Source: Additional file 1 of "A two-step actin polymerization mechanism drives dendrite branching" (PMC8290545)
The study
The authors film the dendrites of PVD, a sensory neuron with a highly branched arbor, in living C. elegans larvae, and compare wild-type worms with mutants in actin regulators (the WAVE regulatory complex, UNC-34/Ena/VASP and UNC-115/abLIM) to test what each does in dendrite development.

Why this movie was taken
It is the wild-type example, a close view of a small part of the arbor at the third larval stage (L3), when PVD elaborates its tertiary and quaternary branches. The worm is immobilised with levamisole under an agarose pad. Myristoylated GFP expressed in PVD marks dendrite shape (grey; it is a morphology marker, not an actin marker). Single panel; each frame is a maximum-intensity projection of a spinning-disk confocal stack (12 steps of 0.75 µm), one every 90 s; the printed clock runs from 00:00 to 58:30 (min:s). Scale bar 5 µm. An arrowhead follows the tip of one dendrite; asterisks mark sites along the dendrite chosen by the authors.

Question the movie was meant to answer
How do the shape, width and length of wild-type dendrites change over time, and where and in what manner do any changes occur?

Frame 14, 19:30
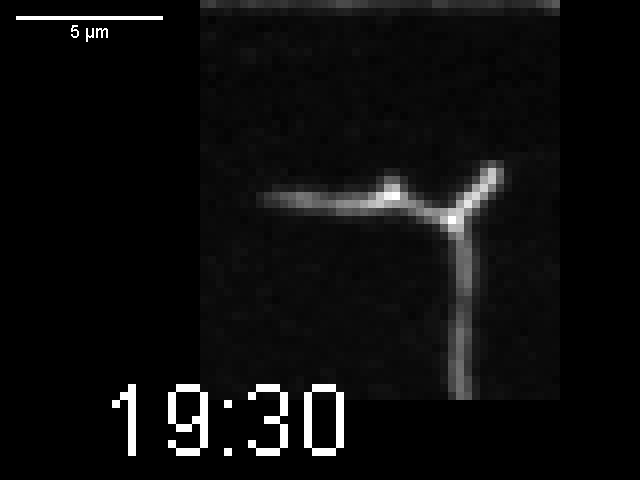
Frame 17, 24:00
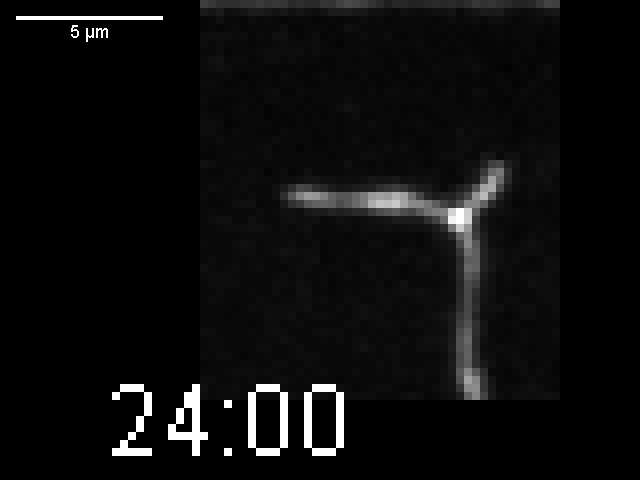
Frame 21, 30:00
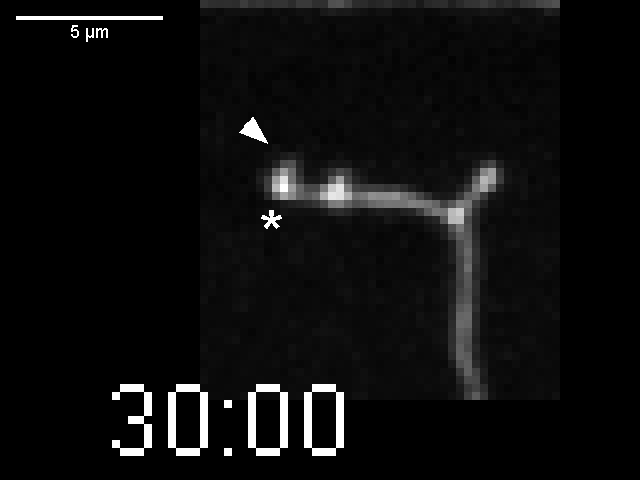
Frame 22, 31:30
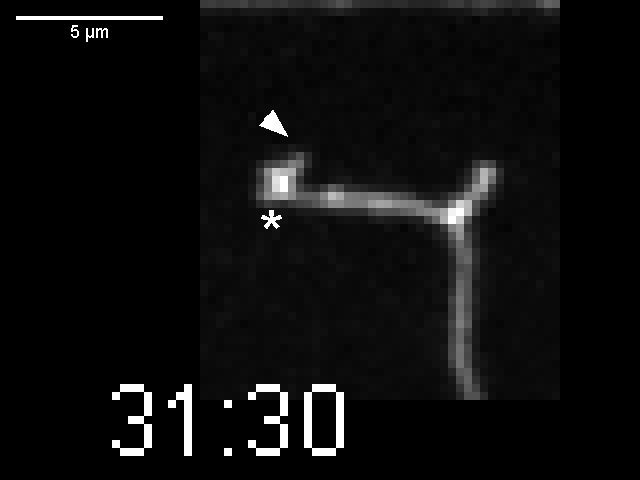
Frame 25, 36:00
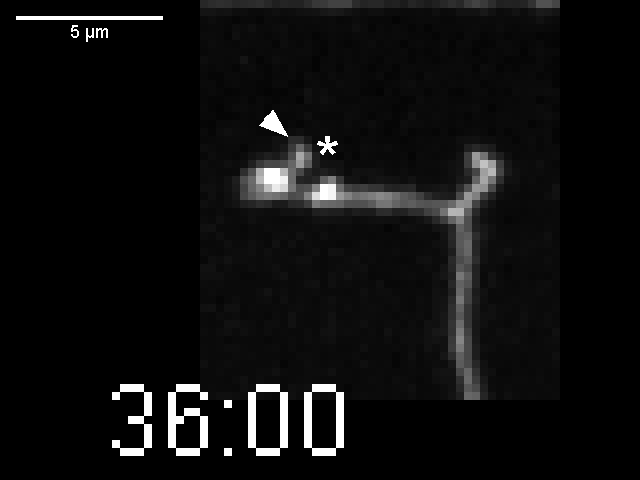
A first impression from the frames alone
Side protrusions start almost only on the side away from the secondary stem, so the bias appears at initiation. Seen: the bud near 2.4 µm (16:30-19:30), every bud at the 4 µm site (27:00-57:00) and the quaternary branch all rise on the side away from the stem. The only hint on the stem-facing side is a dim bulge near the tip at 12:00, which does not become a process. Established: mature quaternary branches point outward, and ligand contact is thought to act largely by preventing retraction of randomly grown dendrites. Inference: random growth with selective retention should give short-lived buds on both sides. One-sided failures as well as one-sided successes suggest that the shaft or its substrate is polarised before a bud forms, for example by receptor or WAVE complex placed on one flank, or by a barrier on the other. Few sites and one branch are shown, and projection hides buds along the optical axis.

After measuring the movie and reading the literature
Side buds are not limited to one flank
In this one worm nerve branch nearly all side buds rise on the outer flank, but in another normal worm filmed by the same authors 5 of 8 counted bud events on two branches were on the inner flank and soon vanished, so budding is not restricted to one side.

The test the claim needs, a complete blind 3D count of buds by side in many animals, cannot be run on these movies. A partial count was run, and it came out against the claim.

Mature quaternary dendrites of PVD point away from the secondary stem. The first reader proposed that this is set when a bud starts, because failed buds in this movie were outward too.

Seen in this movie: 3 of 4 sites are outward (the failed bud near 2.4 µm, the repeated 4 µm site, the lasting branch) and 1 is a brief stem-facing swelling at 12:00. Signal above threshold appears in 26 of 40 frames outward and 5 of 40 stem-facing, the latter near the moving tip. This is one branch, and repeated frames are not independent.

Seen in the only other wild-type movie, one animal: on the two cleanest branches, 5 of 8 events are stem-facing. A ventral branch has 3 of 3 (frames 12, 19-25, 37-39), two of them reaching about 2.5 µm; a dorsal branch has 2 of 5 (frames 42-44). An automated census of six branches supports the ventral result, but most of its other hits are junctions, granules, tips or a joining secondary, so it is not a bud count. A strict barrier or fully polarised shaft is therefore unlikely in wild type.

Against my reading: one dorsal branch in that movie has no stem-facing hit, and two movies with UNC-34:GFP show only outward buds. A graded bias, or differences between branches, remains possible.

The natural alternative is that buds arise on both sides and outward ones survive. It is only suggested: 3 of 6 outward and 0 of 6 stem-facing sites lasted over both movies, which is not significant, and two of three outward sites in the main movie failed. Cause and mechanism are untested, since neither receptor nor ligand was imaged.

The source paper already says that filopodia grow in various directions and only a subset are stabilised, citing these two movies, and its model has unbound filopodia retract. Its live panels and counts and Fig. S1 do not sort buds by flank. PMC13246438, opened in passages, reports stochastic growth with ligand contact preventing retraction. What is left is a small count by side.

Conclusion: the local pattern is real, but strict initiation on one side is contradicted (about 90% likely false); selective survival is plausible, about 55%.

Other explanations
(a) A flank polarised before budding. Strict form: about 0.03, contradicted by 5 stem-facing events. Graded form: about 0.35; for it are this movie, files 6 and 8, and branch B6 in file 4, with 0 stem-facing hits and 2 outward hits, both at the edges of the measured stretch. Against it is B1, with 0 outward. No receptor, ligand or WAVE complex was imaged across the shaft. (b) Branch-to-branch or local difference: B1 is all stem-facing, B6 and the main branch outward. About 0.5 as a contributor; dorsal against ventral cannot be separated with so few branches. (c) Site memory, the same spot re-budding: for it, the 4 µm site and a bud in file 6. About 0.5 as a contributor. (d) Projection or 90 s sampling hides stem-facing buds: the 12:00 lobe lasts one frame and several file 4 events 1-3 frames. About 0.3 as a contributor. (e) The file 4 events are gut granules or crossing dendrites: granules appear as separate drifting streaks, and the scored processes look thin and joined to the shaft. About 0.05 for all five.

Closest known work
Nearest: PMC8290545 (source, passages read): same movies, filopodia in various directions with selective stabilisation; what is left is only a small count by flank. PMC13246438 (opened in passages): stochastic growth without ligand, ligand contact prevents retraction; same principle, no flank count in what I read. PMC12680191 (opened in passages): ligand-free receptor gives disordered outgrowth and some secondary outgrowth is stochastic in direction; differs in branch order. PMC4169376 (opened in passages): wild-type L3 time-lapse of secondaries, no flank count found. PMC5079751 (search abstract only): ectopic ligand redirects dendrites.

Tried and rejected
Against my reading: file 4 branch B6 has no stem-facing hit; files 6 and 8 show only outward buds; in the main movie 2 of 3 outward sites also fail, which weakens survival by side; and the survival comparison does not reach significance. Automated census in full: stem-facing/outward hits B1 3/0, B2 4/2, B3 4/1, B4 2/2, B5 1/2, B6 0/2. These raw hits are not a bud count: B1 frames 36-45 at px 54-63 and the B5 hits are granules or junction; B2 frames 23-45 is a joining secondary; B3 and B4 hits at px 0 are stem or junction; B3 frames 19-33 includes meeting the neighbouring tertiary; B4 hits are at the growing tip; and the B2 outward hit at frames 25-45 overlaps the joining secondary, so that outward site is less certain. A one-site stem-facing hit on B2 (frames 29-30) was not checked by eye and is not counted. B3 stem-facing swellings at frames 19-21 and 40 were left out of the 8 because of nearby tips. In the main movie the value 111 at frame 24 is a swollen tip near overlay marks.

